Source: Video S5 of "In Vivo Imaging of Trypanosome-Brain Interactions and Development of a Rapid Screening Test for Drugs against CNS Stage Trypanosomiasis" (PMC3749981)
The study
The authors infect mice with Trypanosoma brucei brucei strain GVR35 and follow the parasites by whole-animal bioluminescence and by two-photon microscopy of the living, anaesthetised mouse through thinned parietal skull.

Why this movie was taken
Parasites without a fluorescent protein need a dye to be seen, and the authors use DB75, a fluorescent diamidine that is itself trypanocidal. It can label the nucleus and kinetoplast (mitochondrial DNA) of trypanosomes and the nuclei of host cells. Here the meninges of an infected mouse are filmed 24 h after intravenous DB75; the matching figure panel says day 28 of infection. Red: blood plasma, marked with dextran-rhodamine. Blue and green: apparently shorter- and longer-wavelength emission (the colour key is not stated). Excitation 800 nm. Single panel, a projection of a stack 5 µm deep, frame width 105 µm. 50 frames over about 105 s by the printed clock, about 2.1 s apart.

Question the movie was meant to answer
A day after DB75 injection, can trypanosomes be seen outside the blood vessels, and do they move or not?

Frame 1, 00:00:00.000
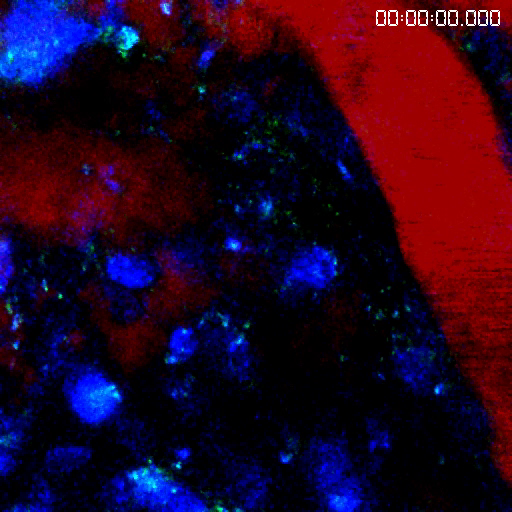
The meninges of this infected mouse hold a blood vessel roughly 25 µm wide, and beside it a connective-tissue space where host cells and trypanosomes can mix. The vessel is perfused: its lumen is filled with dextran-labelled plasma, broken by short dark streaks where blood cells, which exclude the dextran, probably cross the scan too fast to be resolved. Its wall holds most of the tracer in, as the edge is sharp. Fainter dextran patches beyond it could be other vessels partly out of focus, leaked plasma, or tracer taken up by phagocytes.

A day after injection, DB75 has left the blood and bound within the tissue. The rounded bodies of about 8-12 µm are probably nuclei of host cells, either resident stromal cells or leukocytes recruited by the infection. Granular, longer-wavelength signal around some of them may be dye held in lysosome-like compartments. Bodies of only 1-3 µm, several lying outside the vessel, are the right size for trypanosome nuclei, but host granules or debris would look similar.

Living *T. brucei* swims by beating its flagellum, so repeated displacement would separate parasites from resident material. Stillness would be ambiguous, since DB75 also kills trypanosomes. One frame cannot settle motility.

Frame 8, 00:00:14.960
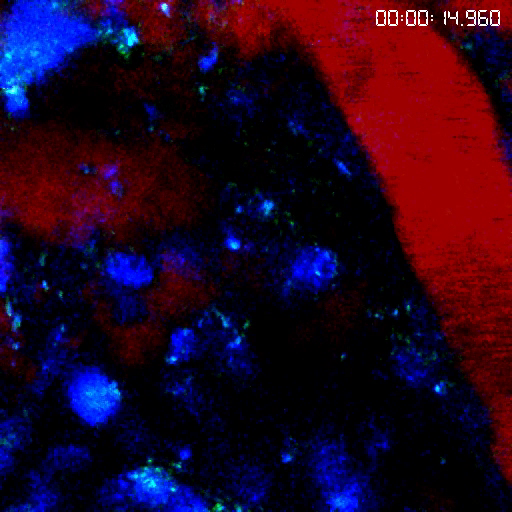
Some material outside the vessel is moving within seconds, while most of the DB75-labelled tissue stays anchored. A loose granular patch, roughly 15 µm across, lies between the host nuclei and the vessel at first, shifts toward the vessel wall over about 4 s, is drawn out into a beaded line about 15 µm long beside the wall at 6.3 s, and is gone by 8.5 s; fainter signal returns there briefly around 10-13 s. The large nuclei and wall barely move, so tissue drift cannot explain this. A swimming trypanosome is the best guess, its signal smeared by a slow scan and lost when it leaves the 5 µm stack, though one parasite cannot be told from several.

A body about 6 µm long near the upper vessel wall also moves. It edges some 4-5 µm toward the vessel by 6-11 s, with a small bright spot ahead of it, and is back near its starting place by 15.0 s. An anchored, wriggling parasite or a fast host-cell process could do this.

A separate body of about 5 µm appears beside the large labelled mass between 12.7 and 15.0 s. That is probably too fast for a crawling leukocyte, but a parasite rising into the plane would fit. The small bodies over the fainter dextran patch hold position, and could be host granules or immobile parasites.

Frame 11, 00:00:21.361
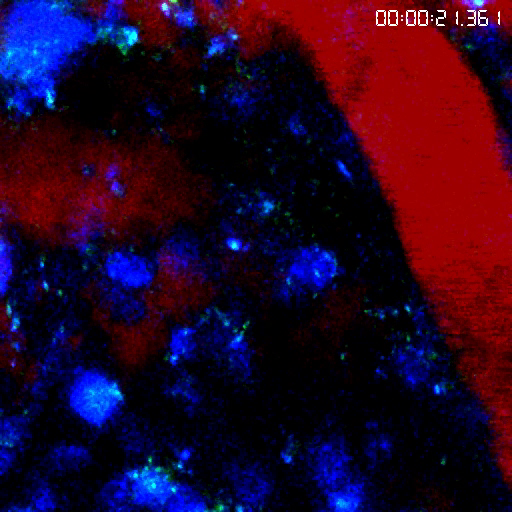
The body that surfaced beside the large labelled mass keeps moving, which strengthens the case for a live trypanosome outside the perfused vessel. Its brightest spot creeps at first, then advances about 5 µm in each of the last two intervals along the edge of the mass, turning as it goes, while the signal around it changes from compact to ragged. About 2 µm/s is some tenfold faster than T cells, which average about 10 µm/min in the meninges of trypanosome-infected mice (PMC4400075), and neighbouring nuclei stay put, so flagellar beating is the likely motor. A parasite wriggling against a host cell would fit, although a flailing cell process is possible, and the nucleus and kinetoplast cannot be told apart.

The small body near the upper vessel wall, settled since 15.0 s, again shifts toward the vessel in the last 2 s, with a bright spot at its leading end. Bright material appears close by, and across the vessel, from 19.3 s; these may be other parasites entering the plane.

The small bodies over the dextran patch and a rod beside the vessel wall stay still, so dead parasites or host material remain possible.

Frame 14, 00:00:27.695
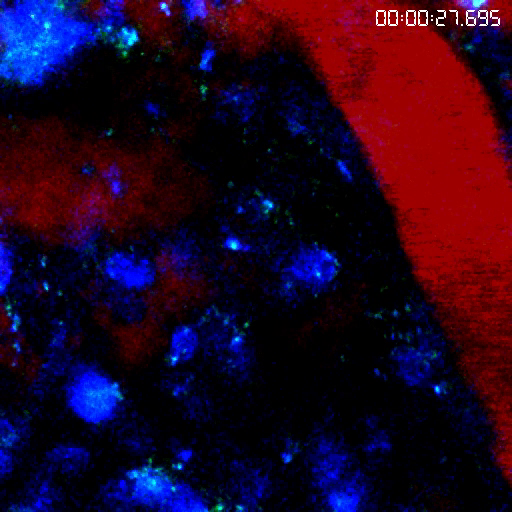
The likely trypanosome beside the large labelled mass has left the imaged layer. Its bright spot lingers faintly just below the mass at 23.5 s and is gone by 25.5 s, leaving the mass with a smoother edge, so most of that ragged border probably belonged to the visitor. Nothing crosses the neighbouring dextran patch, which favours an exit in depth.

The small body near the upper vessel wall goes back to where it lay before its last excursion. It moves some 4-5 µm away from the vessel between 23.5 and 25.5 s, then changes from compact to a tilted rod about 5 µm long. This second trip out and back about one spot is fast enough for flagellar wriggling, but suggests that the body is held there; a fast host-cell process is also possible.

The paired bodies over the dextran patch keep their place and their 3-4 µm spacing. A nucleus and kinetoplast could be that far apart, but a kinetoplast is normally much smaller than the nucleus, and these look similar in size. Dead parasites or host granules remain open.

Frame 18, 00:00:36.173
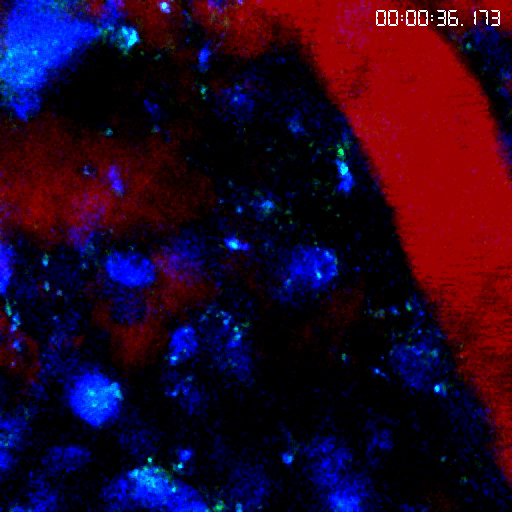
Movement has resumed at the lower border of the large labelled mass. A strand about 10 µm long and 3 µm wide reaches toward the dextran patch by 29.8 s, then becomes blunt, tapers and is blunt again over the next three frames, without detaching. A trypanosome wriggling against the host cell would do this, and it lies where the earlier visitor faded, so that parasite may have re-entered rather than left for good. However, the mass's own border also reshapes, so a rapidly moving host-cell process remains possible.

Beside the vessel wall, a granular group of bodies shows at 29.8 s and is gone by 31.9 s; by 36.2 s a bright chain about 10 µm long overlies the resting rod. This is probably a mover arriving, since the vessel edge is steady. Its longer-wavelength part could be its DNA: in other infected mice, injected DB75 gave trypanosome nuclei and kinetoplasts in the meninges longer-wavelength fluorescence, sometimes with shorter-wavelength cytoplasm (PMC4400075). DB75 in the parasite's acidocalcisomes or host granules could look alike.

The paired bodies over the dextran patch still hold position.

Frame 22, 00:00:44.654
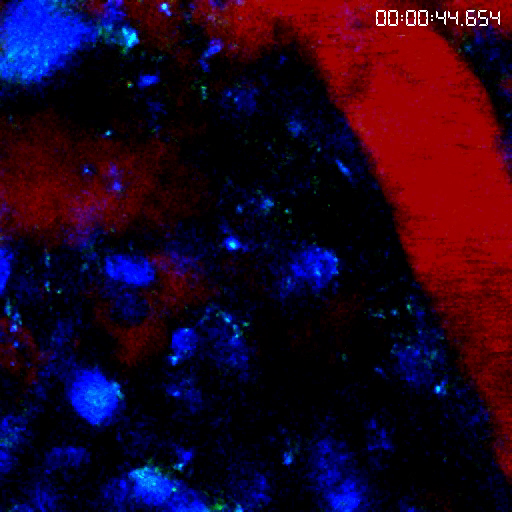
The likely trypanosome at the lower border of the large labelled mass leaves again. It does not simply draw back: its tip shifts about 5 µm sideways along the edge by 38.3 s, narrows to a point at 40.5 s, and is gone by 42.7 s, leaving the mass rounded. Repeated loss and return at one border fits a parasite wriggling through the thin imaged layer better than one steadily retracting host process, though that is not excluded.

Beyond the vessel's far wall, a body about 5 µm long with strong longer-wavelength signal appears at 38.3 s, shifts toward the field edge at 40.5 s and is gone by 42.7 s, so brief visitors occur on both sides of the vessel. At 44.7 s a compact body about 4 µm long, with a longer-wavelength grain beside it, appears in the dark gap near the mass. A parasite entering the plane could do this, but no visible path links it to the departed one. The rod near the upper vessel wall also resumes moving, shifting about 2-3 µm and tilting after 40.5 s.

The chain over the resting rod beside the vessel disappears by 38.3 s while the rod stays, so these were probably separate bodies. The paired bodies remain in place.

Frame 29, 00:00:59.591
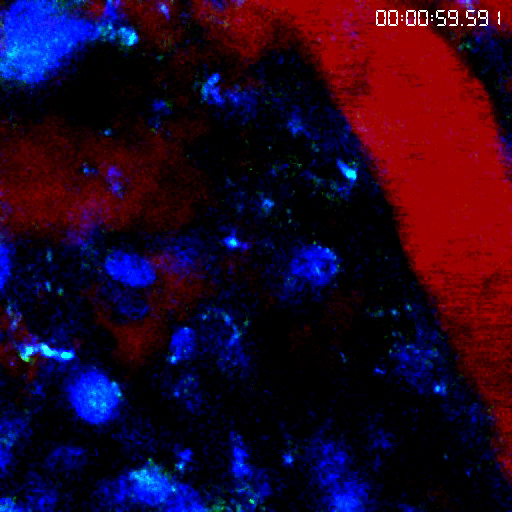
Another body with good trypanosome credentials enters the tissue, well away from the large vessel. A bright body up to 5 µm long shows at the edge of the field from 48.9 to 53.2 s and leaves; hazy material appears at the border of a small dextran patch at 57.6 s. Two seconds later a bright, beaded, slightly bent body about 11 µm long and 2 µm wide lies there, reaching past the dextran toward an unmoving host nucleus. This is the most parasite-like outline so far, though short for a whole *T. brucei*, perhaps because part lies outside the stack. The patch may be a small vessel, so that end could still be inside or above it.

A second body surfaces near the lower host cells at 57.6 s and forms a strand about 12 µm long by 59.6 s. Other likely visitors are a strong longer-wavelength grain that appears to shift about 9 µm along the large vessel between 51.2 and 53.2 s, passing the resting rod, and a body beyond the far wall at 53.2 s.

The mover near the upper vessel wall travels 7-8 µm farther from the vessel. Ragged strands at 55.4 s separate into two bodies about 10 µm apart at 57.6 s, and only the original is left at 59.6 s, so a second parasite may have passed. Bright grains return over the resting rod, which suggests another visit. The paired bodies still hold position.

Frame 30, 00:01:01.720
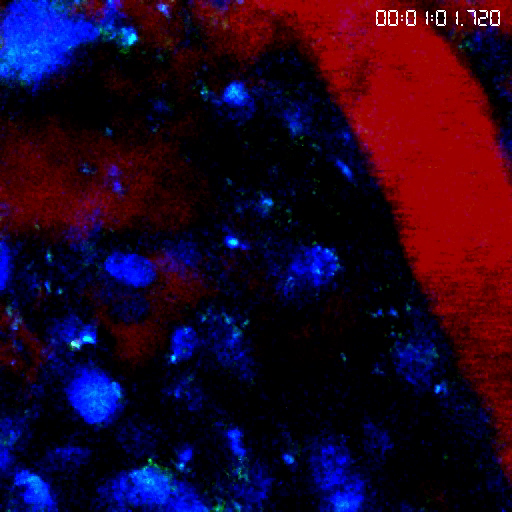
The beaded body now swims clear of the small dextran patch, the strongest evidence yet for a live trypanosome in the tissue itself. In 2.1 s its centre advances about 7 µm, or 3-4 µm/s, into a dextran-free gap between host nuclei that stay put. This largely answers the earlier worry that it was inside or above a small vessel. The 11 µm outline shortens to two bright spots 2-3 µm apart with hazy signal behind, as if the parasite had bent or tilted out of the thin layer. The longer-wavelength part at its rear probably travels with it, which would suit a DB75-loaded nucleus or kinetoplast.

The strand near the lower host cells moves some 3-4 µm farther into the tissue and becomes a body about 8 µm long, trailed by longer-wavelength grains. This could be a second swimmer.

Near the upper vessel wall, the other mover rounds up about 5 µm closer to the vessel, reversing its course, though a second body could have surfaced there. The grains over the resting rod vanish while the rod stays, favouring another brief visitor. A nucleus-sized body brightens at the tissue's lower edge; a host cell or a coiled parasite is possible. The paired bodies remain still.

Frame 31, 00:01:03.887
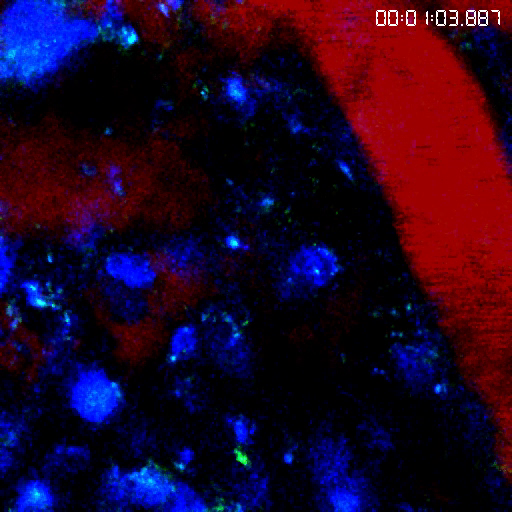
The likely trypanosome in the dextran-free gap has probably turned back the way it came. Its two bright spots vanish from between the host nuclei, and a bright, bent body with beaded signal trailing from it appears about 12 µm away, just outside the small dextran patch. If this is the same parasite, it moved at almost 6 µm/s, within reach of a beating flagellum and far too fast for a crawling leukocyte. The bent chain spans about 12 µm, but some grains were already there, so not all of it need be parasite. With no frame between, one parasite leaving as another surfaces remains possible. The longer-wavelength grain cannot be matched to one spot, which weakens the idea that it travels with the body.

Near the lower host cells, the other body shifts 2-3 µm, and the loose longer-wavelength grains behind it give way to one strong patch about 5 µm long. A DB75-loaded nucleus or kinetoplast, smeared by movement, could explain it, as could host lysosomes. The mover near the upper vessel wall merely reshapes, and the rod and paired bodies stay still.

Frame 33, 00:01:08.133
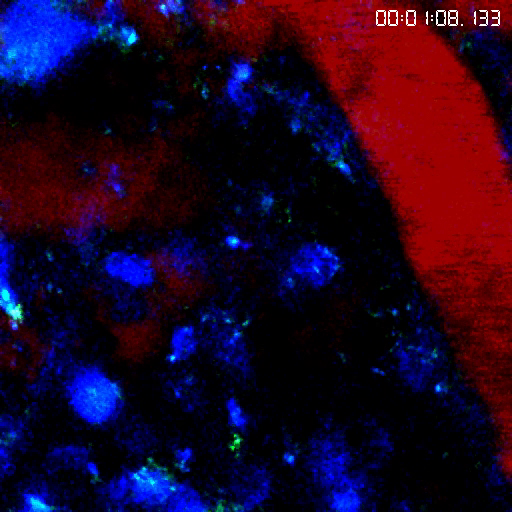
The small dextran patch probably holds two trypanosomes for a moment. At 66.0 s a bright body at the edge of the field and a separate one about 8 µm long each carry longer-wavelength signal at one end. Each frame gathers its stack over about 2 s, so one fast parasite might have been caught twice. By 68.1 s only one beaded streak remains, running past the patch at the field edge. The grains that trailed behind the body at 63.9 s vanish in the first 2 s, so many of them probably belonged to the parasite after all.

A hazy, granular band about 20 µm long and only a few micrometres wide appears beside the large vessel in the last 2 s. It lies outside the dextran-filled lumen and reaches the resting rod. That is about the length of a whole *T. brucei*, so a parasite gliding along the wall would fit, though two parasites or a host cell in the wall remain possible. Farther up, the existing mover shifts about 4 µm and lengthens.

Near the lower host cells, the body and its strong longer-wavelength patch both end 3-4 µm from their starting points, in a similar direction. This favours one slowly bending parasite carrying its DB75-loaded nucleus behind it over unrelated host lysosomes. The paired bodies stay still.

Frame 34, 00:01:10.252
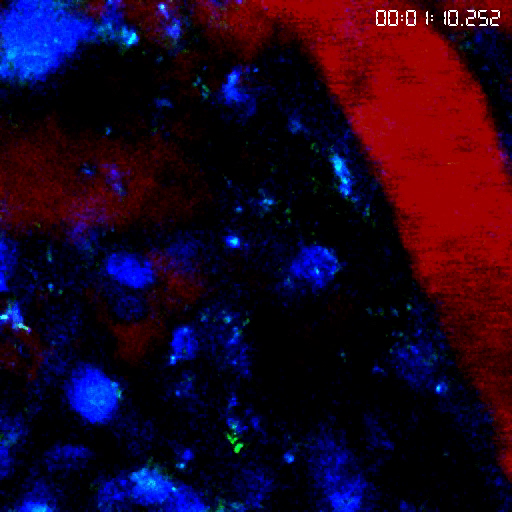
The likely trypanosome beside the large vessel has probably slid along the outside of the wall and gathered over the resting rod. The hazy band disappears within 2.1 s, leaving only a faint body that has not moved, while a bright, beaded rod about 11 µm long now reaches some 4 µm farther along the wall. One parasite advancing into the layer as its rear leaves would explain both changes, and the sharp dextran edge argues against leakage or vessel movement. The resident body lay within the band, so the 20 µm length is weaker evidence for one whole parasite than I suggested.

The parasite by the small dextran patch bends instead of continuing out of view, so it is still active but gaining little ground. Near the lower host cells, the small body fades as its longer-wavelength patch spreads into a cluster about 6 µm long. A twisting parasite could do this, its nucleus smeared as it moves while the scan is made, although the host-lysosome alternative remains. The paired bodies stay still.

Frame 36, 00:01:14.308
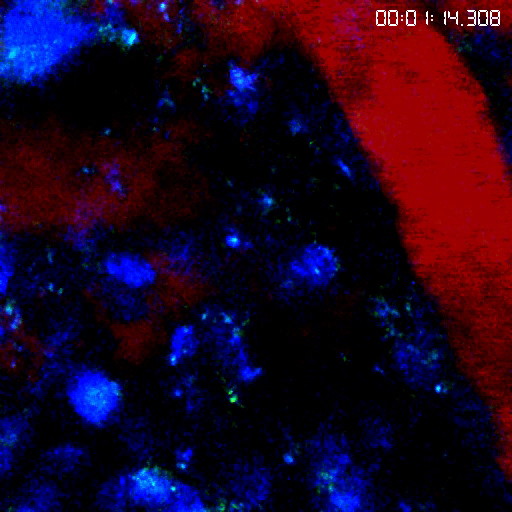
The small body near the lower host cells is now best explained as one swimming trypanosome. It and its strong longer-wavelength cluster both advance about 2 µm in the first 2 s and then about 7 µm in the next 2 s, toward the granular host cell, keeping about 5-6 µm apart. Such matched travel is hard to get from a resident host lysosome. It fits the labelling seen in some other infected mice, with DB75 shifted to longer wavelengths in the parasite's nucleus and shorter in its cytoplasm (PMC4400075); if so, the nucleus trails the leading part of the cell. The cluster dims as the body brightens, probably as the parasite tilts through the thin layer.

The visitor beside the large vessel is gone by 72.3 s, leaving the resting rod unchanged, so the rod is a separate body. Grains strengthen farther down the wall, but no path links them to the visitor. The parasite by the small dextran patch fades to scattered grains, probably leaving the layer. The mover near the upper vessel wall sprouts ragged points while gaining little ground, as wriggling would produce, although a host process remains possible. The paired bodies stay still.

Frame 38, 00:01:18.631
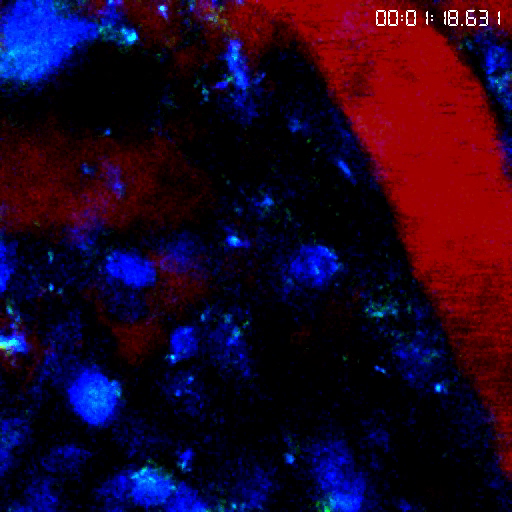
The mover near the upper vessel wall shows rapid, reversible shape change, as a wriggling trypanosome would. It gathers into a compact body about 8 µm across by 76.5 s, then draws out into a strand roughly 10 µm long and 3 µm wide, reaching away from its old position. Side arms on the strand could be a body smeared while beating, a second parasite or host-cell processes, so the identity is not settled. The longer-wavelength grains beside it largely stay put and probably belong to resident material.

The swimmer near the lower host cells vanishes together with its cluster within 2.1 s, as expected if one parasite left the layer; the granular host cell it approached remains.

By 78.6 s, a bright body about 5 µm long with strong longer-wavelength signal appears at the small dextran patch, where the earlier parasite faded, so it may have returned. Granular material about 10 µm long also surfaces again beyond the vessel's far wall, outside the lumen, possibly another parasite. The resting rod and paired bodies stay still.

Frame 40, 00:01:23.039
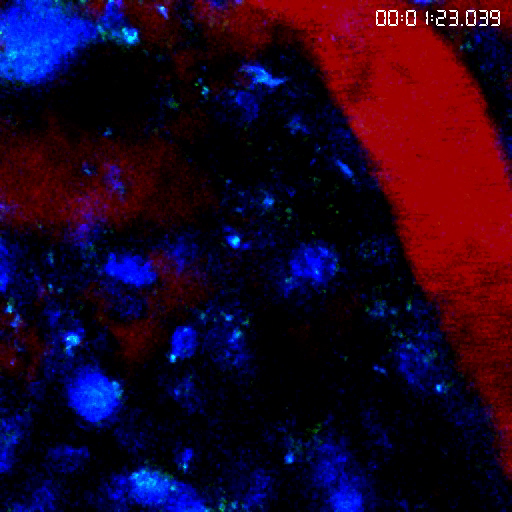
The trypanosome that reappeared at the small dextran patch makes another run into the tissue, which supports a live swimmer working back and forth along this route. It advances roughly 10 µm in the first 2.1 s, almost 5 µm/s, stretching into a streak 8-9 µm long. It then gains only about 2 µm and gathers into a compact body near an unmoving host nucleus, as expected if it bends or tilts out of the layer. Some longer-wavelength signal goes with it, consistent with DB75 in the parasite's nucleus or kinetoplast.

The mover near the upper vessel wall swings through nearly a right angle and shifts about 5 µm toward the vessel. By 83.0 s it is a bent, tapered strand 8-9 µm long without the earlier side arms, making a wriggling parasite more likely than a branched host process. A faint rounded body stays behind, so part of the earlier haze was probably a resident nucleus.

The material beyond the far wall fades, probably leaving the plane, and a body shows briefly over the large vessel at 80.8 s. The resting rod and paired bodies stay still.

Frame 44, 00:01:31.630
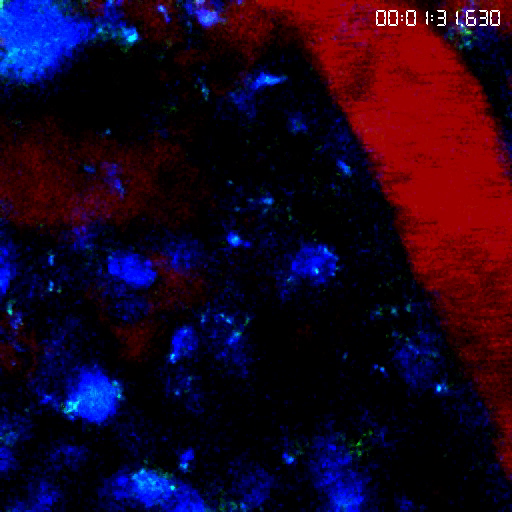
The swimmer that had gathered near the host nucleus runs on to meet it, then works across and out along its far edge, as a live trypanosome exploring the tissue would. It covers about 12 µm in the first 2.2 s, over 5 µm/s, then slows to 1-2 µm/s while overlapping the nucleus. From 87.5 s one end protrudes, by 89.5 s as a blunt, beaded arm about 4 µm long; by 91.6 s its brightest spot lies at the border with faint signal trailing outward, while the nucleus regains its rounded outline. *T. brucei* is extracellular, so the parasite is probably sliding over or under this cell, flattened onto it by the projection. Contact may slow it, though travel in depth would also look slow.

Other bodies lie over the large vessel at 85.3 s; one remains until 89.5 s. Lingering for seconds, it is not free in the flow: it could be a parasite on the wall, inside or out, or an adherent leukocyte. At 87.5 s a body about 8 µm long with longer-wavelength grains lies outside the near wall, farther along the vessel, and another shows beyond the far wall; both are probably brief visitors. The mover near the upper vessel wall reshapes without travelling, and the paired bodies stay still.

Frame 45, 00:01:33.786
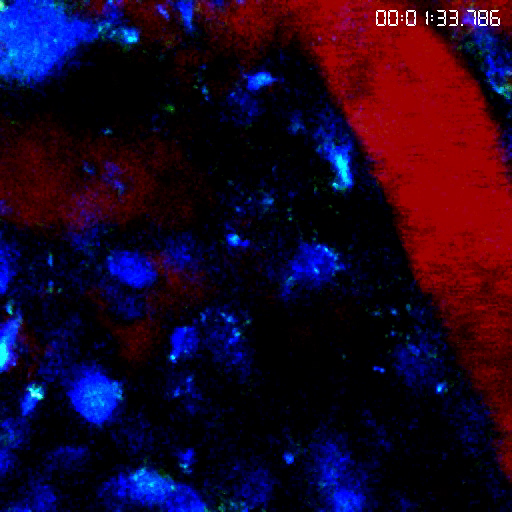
The swimmer that was sliding along the host nucleus has broken free and is moving away from it, so contact with the cell did not trap it. Its bright end moves about 8 µm in 2.2 s, almost 4 µm/s, and a detached, tapered body about 7 µm long now carries strong longer-wavelength signal at one end. That signal left the nucleus border with the body, which favours DB75 in the parasite's own nucleus or kinetoplast over host lysosomes there.

A second bright body, at least 10 µm long and cut by the field edge, appears at the small dextran patch in the same frame. As at 66.0 s, two likely parasites seem to share this route, so the earlier "returns" there need not be one individual.

A beaded streak about 14 µm long covers the resting rod beside the large vessel, probably another visit, and a granular band about 16 µm long surfaces beyond the far wall. The mover near the upper vessel wall shortens without travelling; the paired bodies stay still.

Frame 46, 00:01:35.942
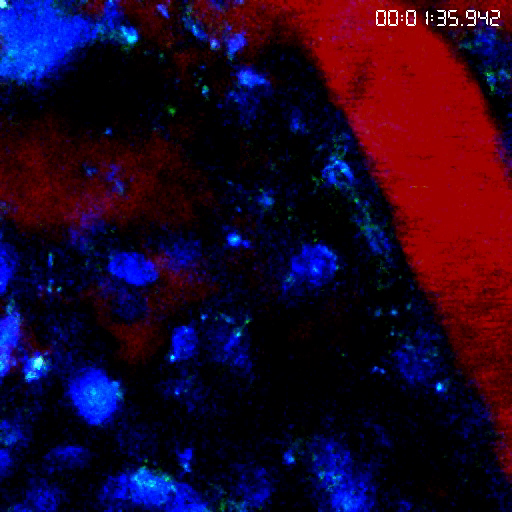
The swimmer that broke away from the host nucleus now turns toward the small dextran patch, keeping up its back-and-forth use of this stretch of tissue. Its strong longer-wavelength end advances about 5 µm in 2.2 s, and the tapered body behind it gathers into a compact form about 5 µm across with two bright spots. The nearby nuclei hold position, so this is self-propelled travel, and a DB75-loaded nucleus or kinetoplast is the best guess for the bright end. The second body at the patch loses its bright spot, probably by tilting or leaving the field, but is seen beside the swimmer for a second frame, which makes two parasites more likely than one caught twice.

Beside the large vessel, the streak over the resting rod gives way to a small loop, with a granular band about 15 µm long running farther along the outside of the wall. A parasite bending and gliding along the wall fits, but two parasites or host granules could too. Near the upper vessel, a chain about 15 µm long appears over faint dextran, so whether it is inside or outside a vessel is unclear. The nearby mover shifts about 2 µm; the paired bodies stay still.

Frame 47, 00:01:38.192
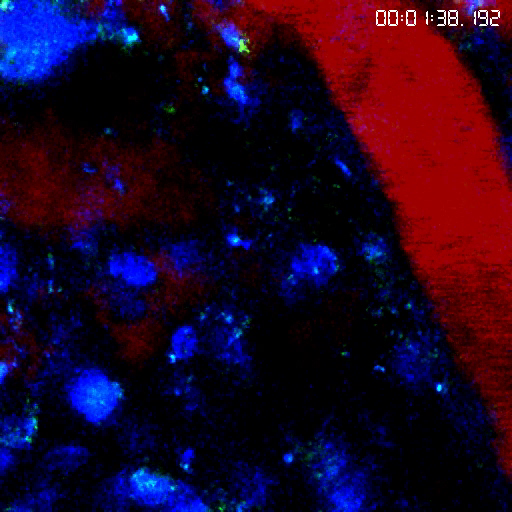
Both likely trypanosomes at the small dextran patch drop from view within 2.3 s, as expected of swimmers in a layer only 5 µm deep. Only a fragment about 3 µm across remains at the field edge, and the dextran they partly hid now shows clearly. About 13 µm away, a hazy body with longer-wavelength grains along one border brightens. The swimmer could have reached it at about 6 µm/s, but faint material was already there, so a host cell with a new visitor is equally possible.

Beside the large vessel, the loop disappears and leaves the resting rod unchanged, while the granular band collapses to a patch about 5 µm wide near its far end. A parasite gliding on along the wall would do this.

Near the upper vessel, the mover stretches into a beaded body about 9-10 µm long. The neighbouring chain shortens, and a strong longer-wavelength grain appears at its end, perhaps a DB75-loaded nucleus. The paired bodies stay still.

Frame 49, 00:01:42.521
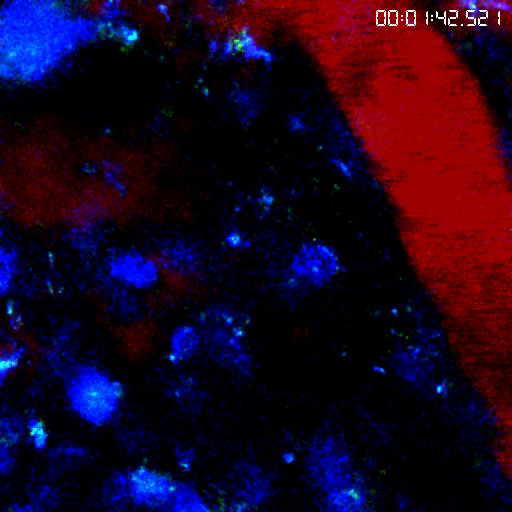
The mover near the upper vessel wall behaves like a trypanosome separate from the tissue beneath it. It gathers into a hooked, compact body by 100.4 s and is gone by 102.5 s, leaving the faint, rounded probable host nucleus seen earlier. A host process would need to retract completely in about 2 s. The neighbouring chain meanwhile becomes a granular patch with a new arm toward the vessel. The mover could have swum there at about 4 µm/s, or the neighbour may simply have bent. The strong longer-wavelength grain shifts about 3 µm, then breaks up, as a nucleus smeared and tilted by a moving parasite might.

The hazy body below the small dextran patch condenses into a bright rod about 6 µm long, which favours a visiting parasite over the host cell alone. Another bright body resurfaces at the patch itself.

The probable glider beside the large vessel is gone by 100.4 s. The resting rod and paired bodies stay in place, so motile parasites and ambiguous still bodies coexist a day after DB75.

